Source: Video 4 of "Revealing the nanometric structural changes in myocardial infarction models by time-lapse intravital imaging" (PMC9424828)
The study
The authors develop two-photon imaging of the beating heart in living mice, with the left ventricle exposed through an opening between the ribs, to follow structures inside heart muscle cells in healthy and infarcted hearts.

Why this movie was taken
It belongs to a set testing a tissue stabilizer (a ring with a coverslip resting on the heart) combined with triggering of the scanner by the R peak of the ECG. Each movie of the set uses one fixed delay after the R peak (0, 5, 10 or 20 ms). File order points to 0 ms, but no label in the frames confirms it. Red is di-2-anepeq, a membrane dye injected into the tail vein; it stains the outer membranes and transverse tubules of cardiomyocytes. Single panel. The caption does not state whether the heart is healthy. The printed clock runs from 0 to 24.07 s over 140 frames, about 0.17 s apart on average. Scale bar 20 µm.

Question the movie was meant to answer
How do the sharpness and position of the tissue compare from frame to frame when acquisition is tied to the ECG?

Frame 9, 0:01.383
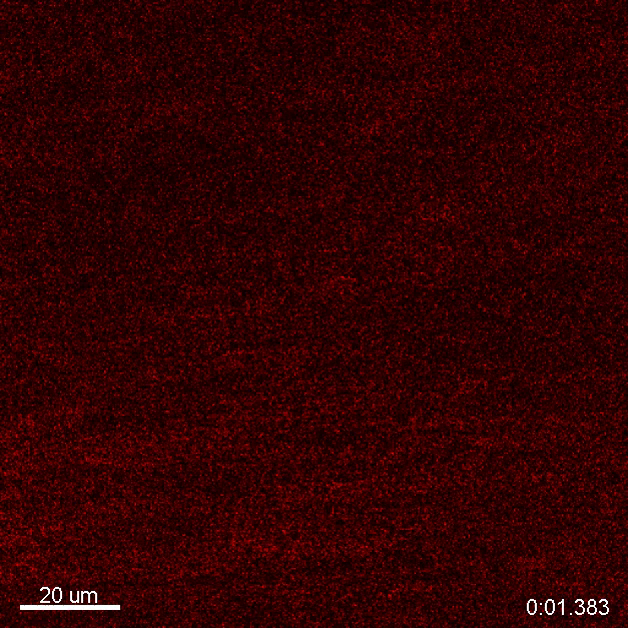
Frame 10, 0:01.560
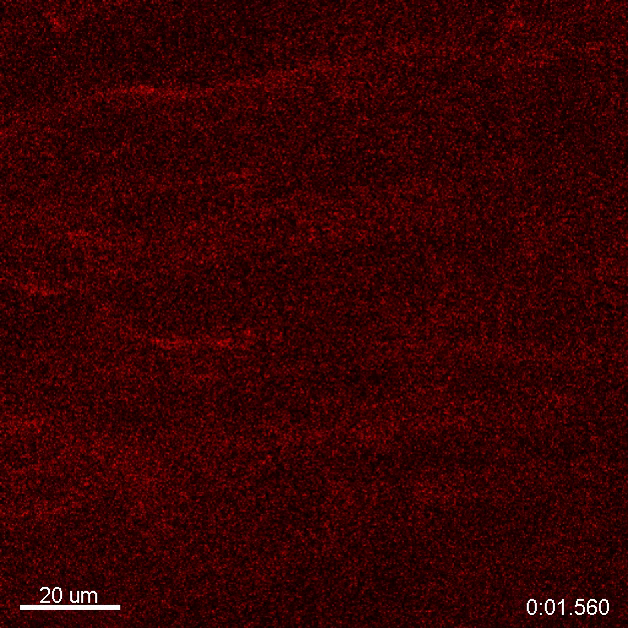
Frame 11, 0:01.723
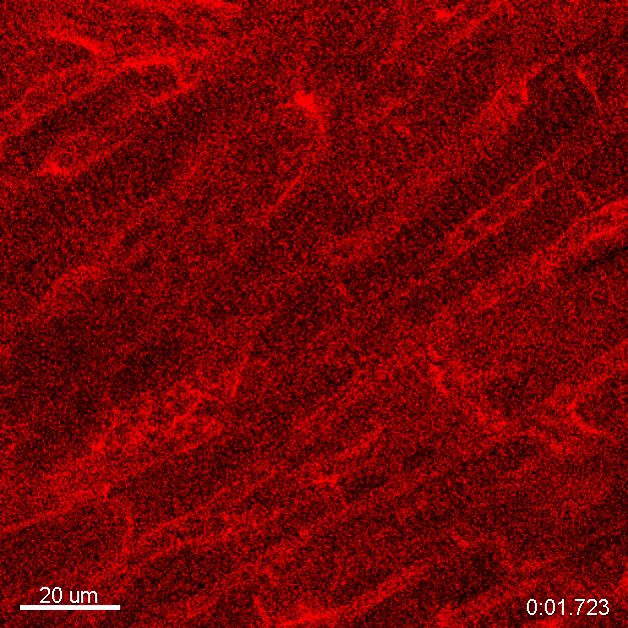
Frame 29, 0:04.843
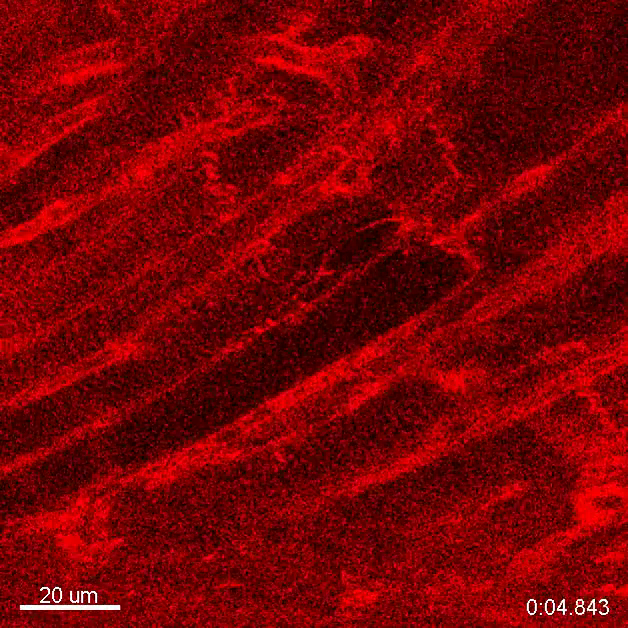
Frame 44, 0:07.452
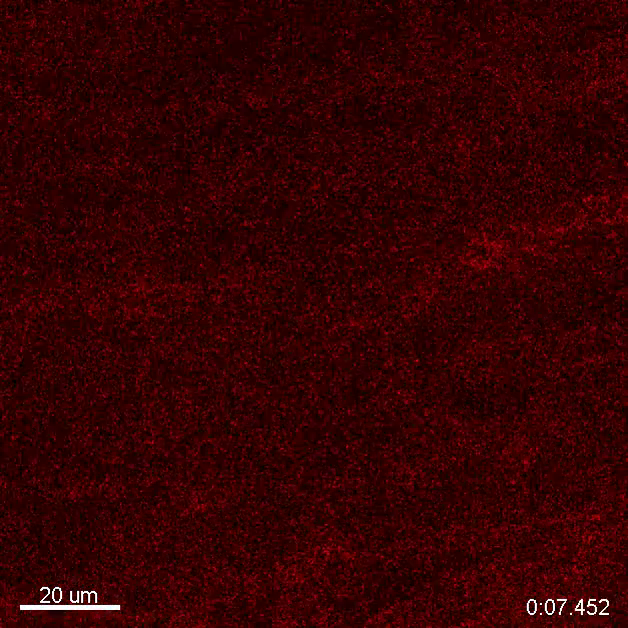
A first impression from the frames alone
The recurring loss-and-glide sequence may be a slow-motion cardiac cycle, sampled because the trigger slips through the beat. Seen: full loss or whole-scan streaking starts near frames 9, 43, 70, 96 and 122, so the gaps are about 34, 27, 26 and 26 frames. The best-sampled episodes share an order: borders vanish late in the scan, fibres become flat and crowded or streaked, almost everything disappears for two or three frames, sharp cells return far from rest, and the tissue glides back over roughly 6 to 9 frames. Inference: if scan start slipped steadily by one beat in 26 frames, each frame would step about 6 to 7 ms through the beat. The dark phase would then last about 15 to 20 ms and the glide about 40 to 60 ms, a plausible scale for fast systolic motion followed by relaxation and filling. A deep breath need not give this order. Against it: frame intervals vary between 0.15 and 0.20 s, the first gap is longer, and partial losses also occur outside the sequence.

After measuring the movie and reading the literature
Beating-heart images drop out about every five seconds
In a gated film of one beating mouse heart the tissue leaves the focus for two or three frames about every five seconds and glides back over a second or so; the pattern does not fit one heartbeat replayed in slow motion and is more likely a deep breath moving the whole heart, though breathing was not recorded.

What cannot be tested comes first: no airway pressure, ECG or ventilation pause accompanies these movies, so the cause stays inferred.

The heart muscle in this movie repeatedly leaves the plane of focus. Five of five listed losses are there, at frames 9, 43, 70, 96 and 122. The picture goes dark for two or three frames, the cells return displaced, and the tissue slides home over about a second. Loss of the lower field is not a constant forerunner: in three of five onsets the frame before is intact.

The three sister movies show 14 more losses. Across four movies 15 gaps average 4.88 s. Shared landmarks show that these are almost certainly one heart, so this is repetition, not independent replication.

Two tests speak against a heartbeat replayed in slow motion. First, a frame is itself drawn over about 33 ms according to the Methods. A slip of 6-7 ms per frame should make darkness creep through the picture over about five frames. Instead 26 of 560 frames are dark from top to bottom, one is mixed and 13 are intermediate; 13 of 18 onsets and 11 of 19 returns complete in one step by a strict rule. The test is thus clear for full blackout and weaker for the return, which often passes through one dim frame. Second, sarcomeres should shorten and lengthen again. The paper's own curve keeps them short for about 55 ms of a beat, eight or nine slow-motion frames, too long to hide in the loss. Yet their spacing during the glide is within 3% of rest in 17 of 18 episodes, and shortened by more than 5% in none, although imposed shrinkage of 5% is detected. Small shifts remain: one sister movie reads 1.3-1.9% short in four of four episodes, and one main-movie episode reads 3.4% long.

A separate ripple of 0.50 s appears in all four movies, matching the stated ventilator rate. Aliasing of it predicts the main movie's spacing fairly well but fails badly in two sister movies.

A deep spontaneous breath remains the most likely cause, at about 55%. Four of five enlarged ECG strips in the supplement show short bursts resembling muscle activity, but these are separate recordings.

The passages and figures opened do not discuss the losses. The nearest work opened already reports that gating on the heartbeat alone fails because the lungs also move the heart. This is a movement artefact, useful as a warning only.

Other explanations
1. Trigger slip / slow-motion beat: about 5%. For: ordered sequence; 3 graded onsets (main 43, Video6 104, Video7 26) and graded dim return frames; Fig. S2 image windows wander and skip after some beats. Against: tests 1 and 2; mean frame interval 173, 173, 162, 167 ms would each need a 3-4% mismatch.
2. Ventilator strokes aliasing with the frame rate: about 3%. For: a fast ripple of 0.497, 0.501, 0.503, 0.500 s in 4 of 4 S3 movies matches the stated 120 breaths/min, and predicts a 25.6-frame pattern in the main movie, close to the observed 26-34. Against: predicts 25.4, 35.7 and 240 frames in Video5, 6, 7; observed 28-32, 27-34, 26-31; and it would strike every third frame, not 2-3 in a row.
3. Ventilator-delivered sigh: about 15% (inside the 80%). For: large real-time excursion. Against: gaps vary 4.4-5.9 s; no sigh setting described.
4. Other body movement: about 10% (inside the 80%). Untested.
5. Arrhythmia or missed R peaks: about 6%. Against: no abnormal clock interval at losses, though time stamps jitter 7-9 ms.
6. Stabilizer slip-stick, or scanner/laser dropout: about 6%. Against: faint moving streaks in dark frames; tissue returns displaced and relaxes.

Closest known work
Nearest opened: PMC6901937 (passages), review of heart intravital imaging: gating on the heartbeat alone was insufficient because lung movement also displaces the heart, so a respiratory window was added. Same: heart-gated images spoiled by breathing. It also describes pacing slightly offset from the capture rate, with ventilation controlled, to sample a whole beat: the slow-motion idea done on purpose. 
PMC4428079 (opened, passages): cardiac plus respiratory double gating and motion artefacts in laser scanning.
PMC6154312 (abstract only): mouse MRI that reacquires data spoiled at each breath.
PMC6207786 and PMC6079295: search results only; beating-heart two-photon imaging.
Left as new: only the 4.4-5.9 s recurrence and roughly one-second settling in this one heart; no new biology.

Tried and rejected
Single-frame sarcomere estimate failed its scaling control (13% shrinkage read 2.44 um); replaced by pooled spectra, which passed. Pooled values next to the loss are too uncertain to use (frame before loss, SD 0.08-0.31 um; it reads 1.99, 2.07, 1.96, 1.89 um; second frame after, 2.11, 2.05, 2.02, 1.97 um).
Clock intervals searched for 2 Hz breathing modulation to prove beat-by-beat triggering: not found in 4 of 4 movies (p 0.34-0.69); Video5 has an unexplained strong 1.86 Hz pattern. Beat-by-beat triggering is therefore not proven from the clock. Interval jitter exceeds the proposed slip but negative lag-1 correlation suggests time-stamp noise, so it is not used as evidence.
My first count of 15 of 18 abrupt onsets was by eye; the scripted strict count is 13 of 18. Landmark tracking unreliable before about frame 5 after loss. One script returned nothing. No source found for gasps in this preparation.

